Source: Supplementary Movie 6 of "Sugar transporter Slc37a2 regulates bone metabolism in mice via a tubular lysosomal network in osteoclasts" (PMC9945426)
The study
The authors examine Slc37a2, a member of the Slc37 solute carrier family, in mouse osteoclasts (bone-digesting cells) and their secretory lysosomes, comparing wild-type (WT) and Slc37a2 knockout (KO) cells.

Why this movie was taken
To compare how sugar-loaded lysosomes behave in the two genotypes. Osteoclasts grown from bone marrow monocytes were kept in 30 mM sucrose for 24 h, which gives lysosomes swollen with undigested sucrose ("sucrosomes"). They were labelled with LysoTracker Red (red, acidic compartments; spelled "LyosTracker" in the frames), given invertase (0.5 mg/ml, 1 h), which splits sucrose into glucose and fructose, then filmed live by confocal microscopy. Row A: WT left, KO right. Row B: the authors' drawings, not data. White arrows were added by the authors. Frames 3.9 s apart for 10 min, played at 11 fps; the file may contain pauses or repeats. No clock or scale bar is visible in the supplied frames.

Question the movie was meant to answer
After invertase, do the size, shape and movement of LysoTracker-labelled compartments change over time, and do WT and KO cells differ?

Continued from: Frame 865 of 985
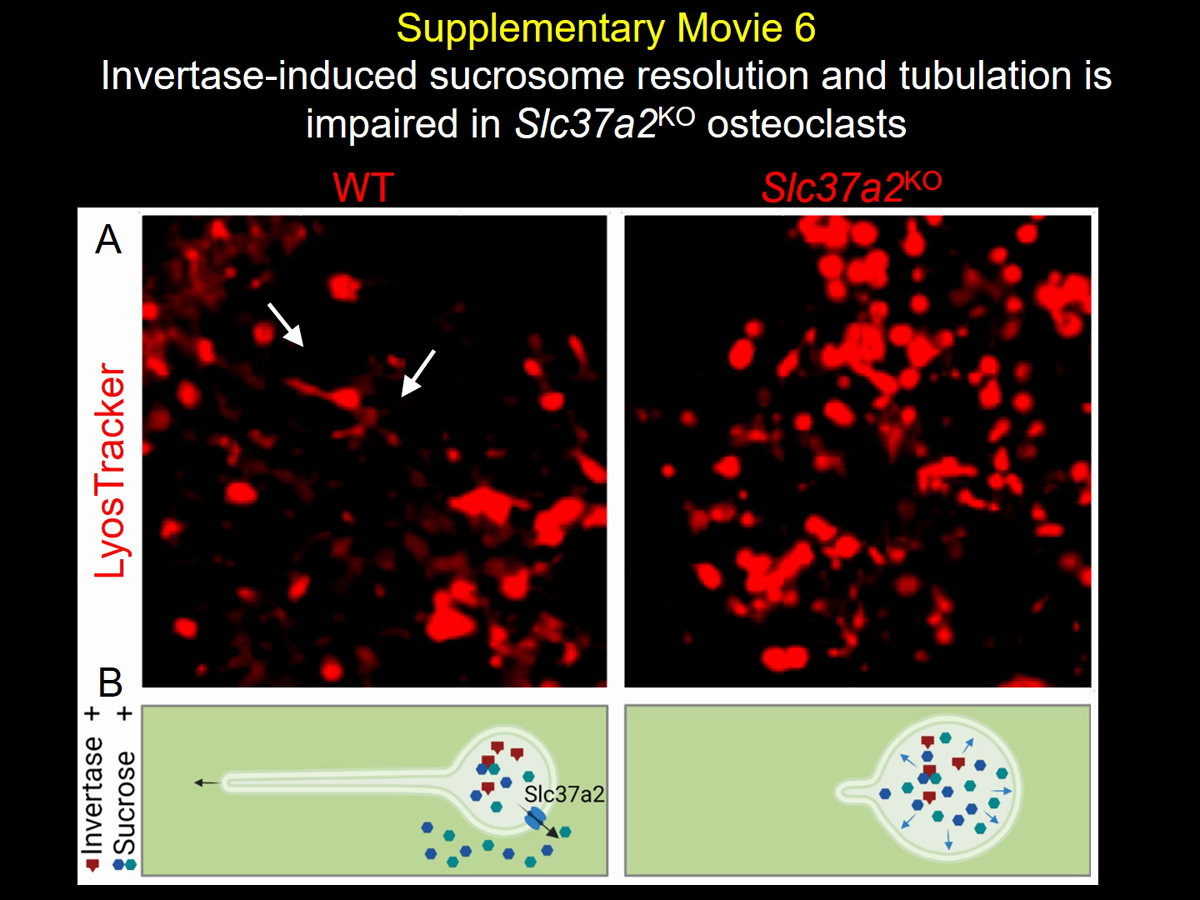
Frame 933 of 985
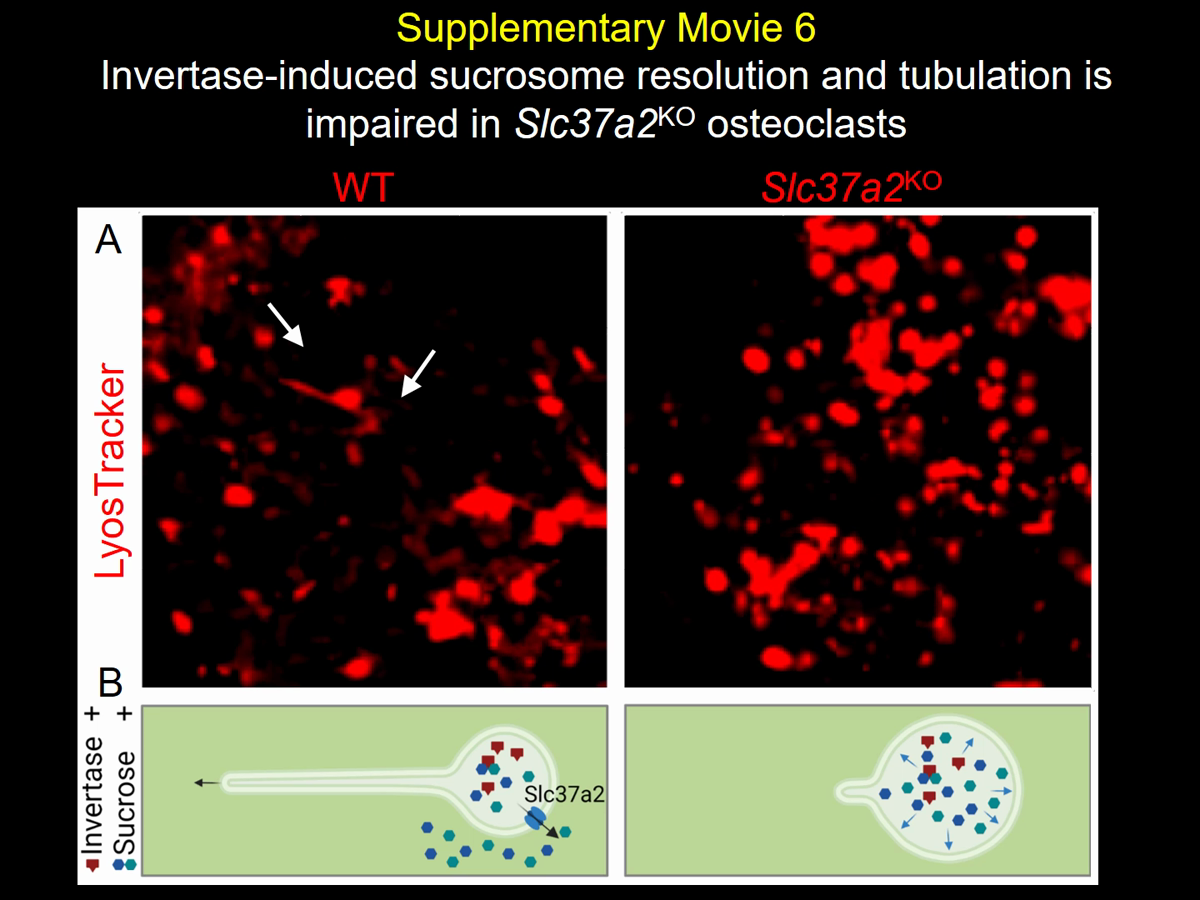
The WT tubulating lysosome has settled into a held, stretched state: its bulb stays almost in place and the tubule remains attached, about as bright as before. Its faint tip lies as far out or slightly farther, so it is not recoiling. A membrane tube anchored at its tip, probably by motors on a microtubule, would behave this way. Its rear side stays active: a forked process behind the bulb loses one branch, and a small rounded body comes to lie just beyond it, as fission would leave it, although a passing lysosome could do the same. Other WT lysosomes keep remodelling: the compact body near the top of the cell becomes knobby again, and parts of the lower cluster separate.

KO lysosomes still exchange shapes without holding a long tubule. The oblique bar beneath the central cluster is lost as rounded bodies gather there, while bodies just beside the cluster join into a thick, lumpy bar that persists, through contact or fusion. To its left, a short rod becomes small, nearly separate spots, suggesting fission or parting neighbours. The low packed bar persists. Short-lived, bulky elongation therefore remains the KO pattern in this interval.

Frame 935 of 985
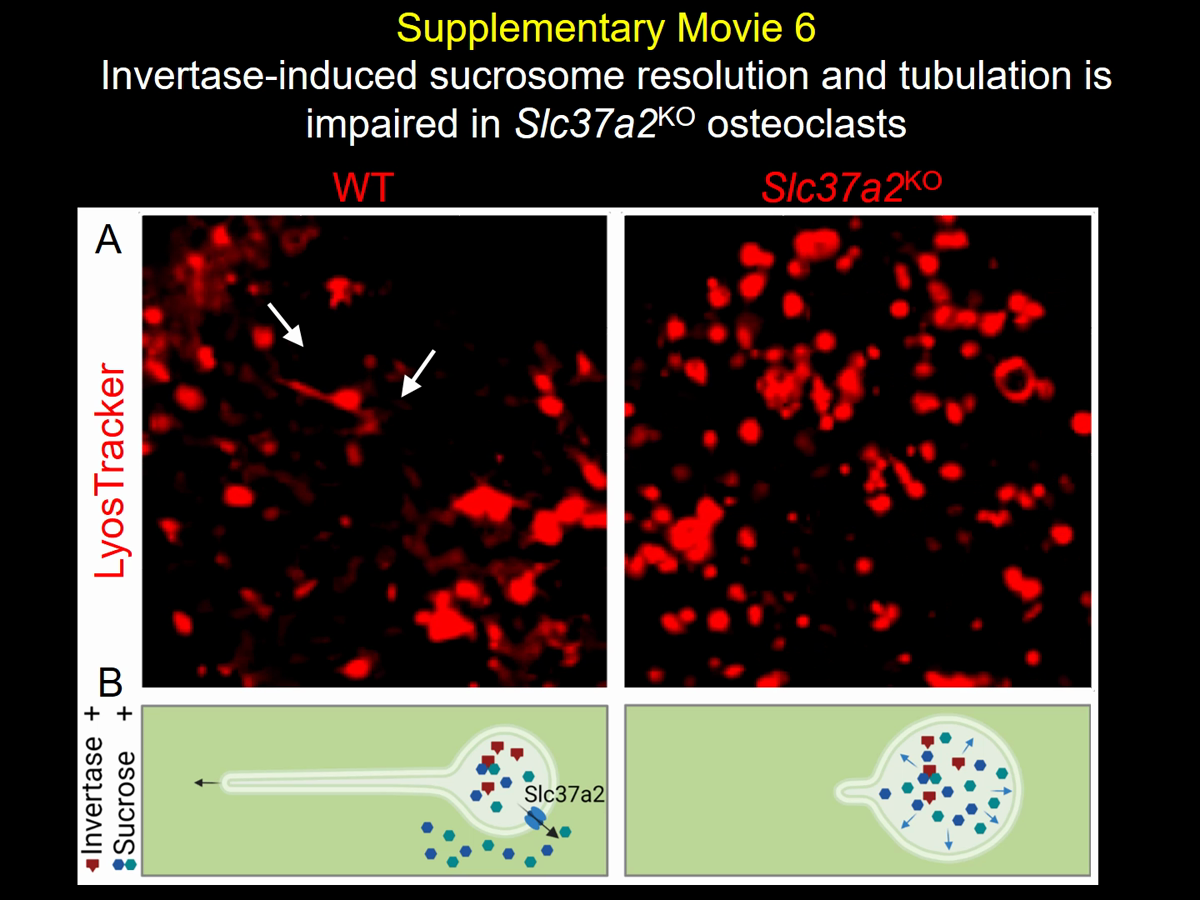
The KO lysosomes have not reorganised here: the KO recording has almost certainly restarted while the WT one runs on. Nearly every KO compartment changes place at once between neighbouring views, the large clusters give way to mostly separate, rounded bodies, and the rimmed compartment that had left the field is back, open-centred with a small neighbour at its side. Organelle traffic cannot do this in a few seconds, and the WT cell barely changes.

The rimmed compartment's return is therefore not a new sucrosome forming, and its final fate stays unknown. KO shapes from here on probably belong to the start of filming and should not be matched in time with WT. The replayed view does include a short, tapering lysosome with a rounded end below the central group, so a stubby extension was probably already present in KO early on.

The WT tubule stays attached to its bulb without recoil, still under sustained pull or anchoring.

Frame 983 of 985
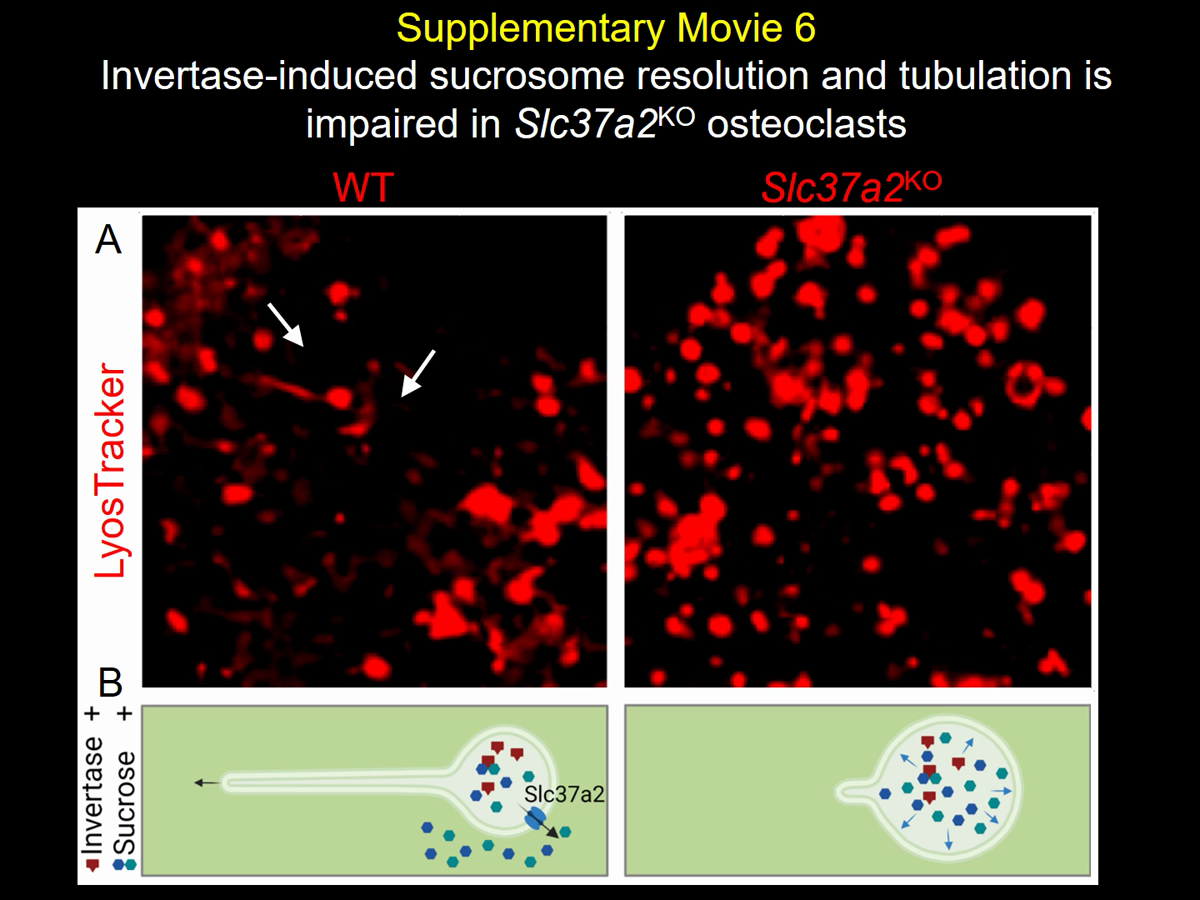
The WT tubulating lysosome ends the film still drawing out. Its tubule tip advances about twice as far as its bulb, so the tubule lengthens again after a long hold. The bulb rounds up, and the neck dims sharply just beside it, as it would if membrane kept passing into a pulled tube and the junction were close to fission; focal drift could also dim it. The process behind the bulb parts from it. Near the top of the WT cell, the knobby body becomes compact late on, leaving a small spot below it, through fission or separation of neighbours.

In the replayed KO sequence, the short tapering lysosome below the central group joins neighbours in an arch, then gives way to rounded bodies, so it was at least partly a chain of touching lysosomes. The rimmed compartment drifts with the whole field but keeps its outer size and dark centre.

In these fields, WT lysosomes sustain long, thin tubules, whereas KO lysosomes move and make extensions that are mostly thicker or briefer, with a few lasting exceptions. Trapped sugar could explain this, but sugar export was not measured.

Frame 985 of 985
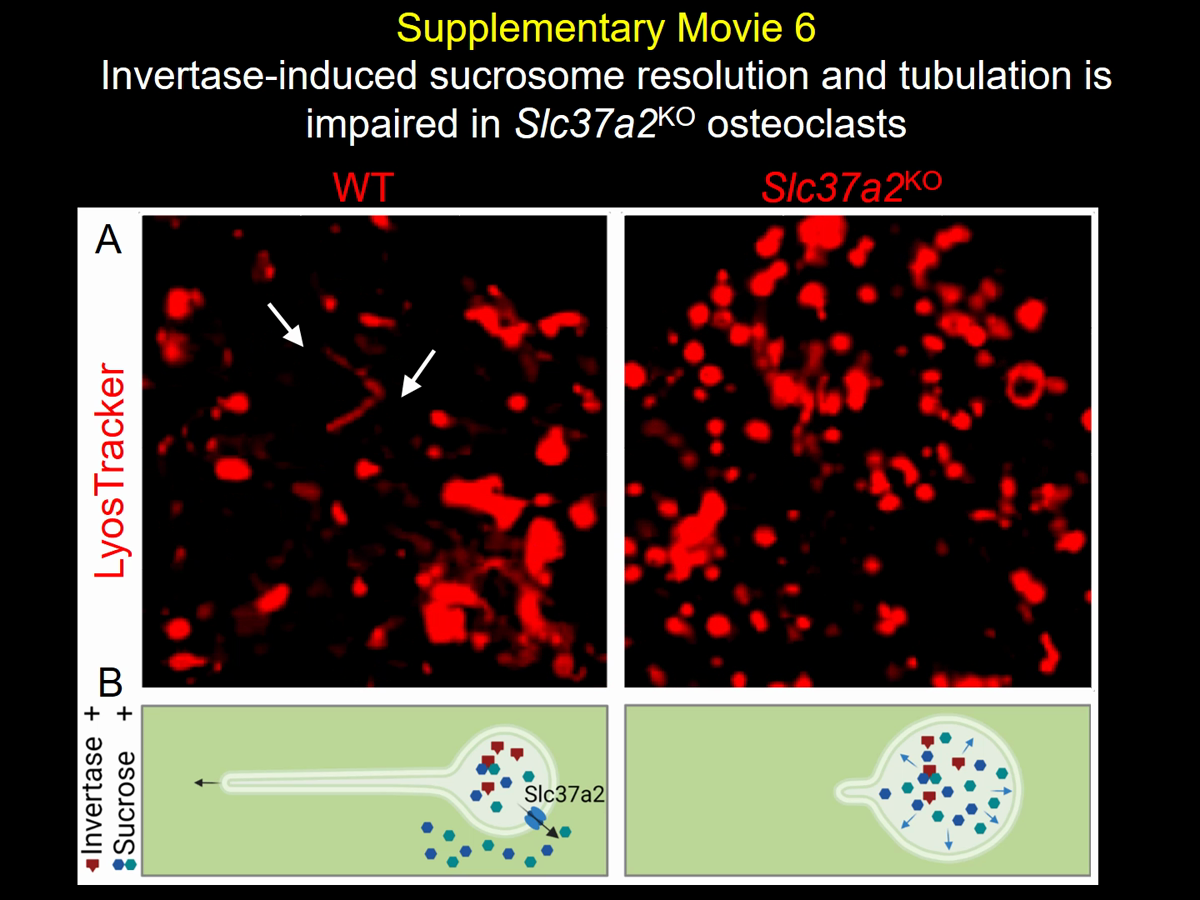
The WT lysosomes have not rebuilt their bent tubule: the WT recording has almost certainly restarted too. Nearly every WT compartment changes place in a single step, the bulb with its long neck vanishes, and the kinked tubule between the arrows returns with both arms, as at the start of filming. The tubulating lysosome was therefore still stretched when last seen, and its later fate is unknown.

KO lysosomes move only modestly in their own replay. Short, slender profiles hang below the central cluster, and a body near the cell's lower edge looks longer and bent, possibly through neighbours touching. The rimmed compartment stays open-centred.

Seen beside its end, the WT starting state shows tubules at both times, so WT lysosomes were turning tubules over rather than beginning to tubulate during filming. Osteoclasts without sucrose also carry dense tubular lysosome networks in the authors' companion movies, so WT tubules may be the normal state persisting or returning. Shrinkage of the whole population is not shown here and, if it happened, could have come earlier, during the invertase hour. The movie thus supports impaired sustained, thin tubulation in KO better than it demonstrates sucrosome resolution or sugar export.

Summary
Osteoclast lysosomes normally export digestion products through membrane transporters. Sucrose swells them, invertase splits it, and they can shrink only if the resulting sugars leave, freeing membrane that motors can draw into tubules. The timing is uncertain: the WT run holds about 360 different images, which is 23 minutes at the stated 3.9 s, not 10. A true 10 minutes would mean one image every 1.7 s. The KO run is slightly shorter, about 340 images.

WT lysosomes repeatedly extended and collapsed. A small acidic body glided along the bent tubule's upper arm (frames 190–218), and that tubule broke into short bodies by frame 305, about 30% of the run. A lysosome that had come off a large cluster stretched, recoiled and re-extended, forming a bulb with a long neck by frame 525. The bulb then followed its tubule, lost about a third of its area between frames 461 and 983, and was still drawn out at the end.

KO lysosomes also moved, clustered and extended, but mostly stayed rounded. Two rods lasted about 90–100 frames: a thick one (frames 235–325) and a thin one at the edge (about 680–784). The bent WT tubule lasted about 270 and the later one about 480. A KO tail near frame 709 soon weakened. The whole KO field also slid sideways by nearly a fifth of its width, carrying a rimmed, dark-centred compartment out of view. The KO recording restarted at about frame 935 and WT at 985, so those changes are not biological.

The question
Partly answered. Compartments of both genotypes changed shape and position, but WT lysosomes held long, thin tubules (frames 1, 525 and 865), while KO extensions were mostly thicker or briefer (frames 305, 525 and 709). Counts of thin profiles favour WT when dim signal is included but not when only bright signal is, so the difference concerns thin, faint tubules. KO lysosomes remained mobile, although their common drift is not organelle traffic. Size is poorly answered: one WT lysosome shrank as it tubulated, no population shrinkage was shown, and the filled, rounded KO bodies could themselves be sucrosomes.

Filming began after an hour of invertase, without a pre-invertase or untreated view. Osteoclasts without sucrose also show tubular lysosomes in the companion movies, so the difference could predate the enzyme. One field per genotype cannot show how general it is. Impaired sustained, thin tubulation in KO is supported; impaired sucrosome resolution and sugar export are not demonstrated.

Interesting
First, the WT tubule advanced before its bulb (frames 583–653), and an earlier lysosome glided along the bent tubule's arm. Motors may pull membrane and cargo along shared microtubules. Confidence is good for the order and the glide, low for track reuse. Image labelled microtubules and lysosomal membrane together, then depolymerise microtubules or inhibit kinesin or dynein.

Second, KO lysosomes elongated but seldom thinned into tubules (frames 235–787). High membrane tension from retained solute is proposed to oppose endomembrane remodelling (PMC7820182), though fewer tubulation factors could too. Confidence is moderate for the pattern, low for the cause. Measure tubule width and lifetime across many cells, with a lysosomal tension probe, mild hypertonic shock and transporter re-expression.

Third, the rimmed KO compartment kept its outer size to within about a tenth until the field's edge began to cut it (frames 1–450), although its dark centre narrowed at times. It may be a sucrosome that invertase never reached, or one that cannot empty. Sucrosome lumens are acidic in fibroblasts (PMC11151095), so an unlabelled centre is also compatible with some other vacuole. Confidence that it is one compartment is moderate; its cause is unknown. Follow fluorescent invertase and a membrane marker in three dimensions, before and after enzyme, in both genotypes.

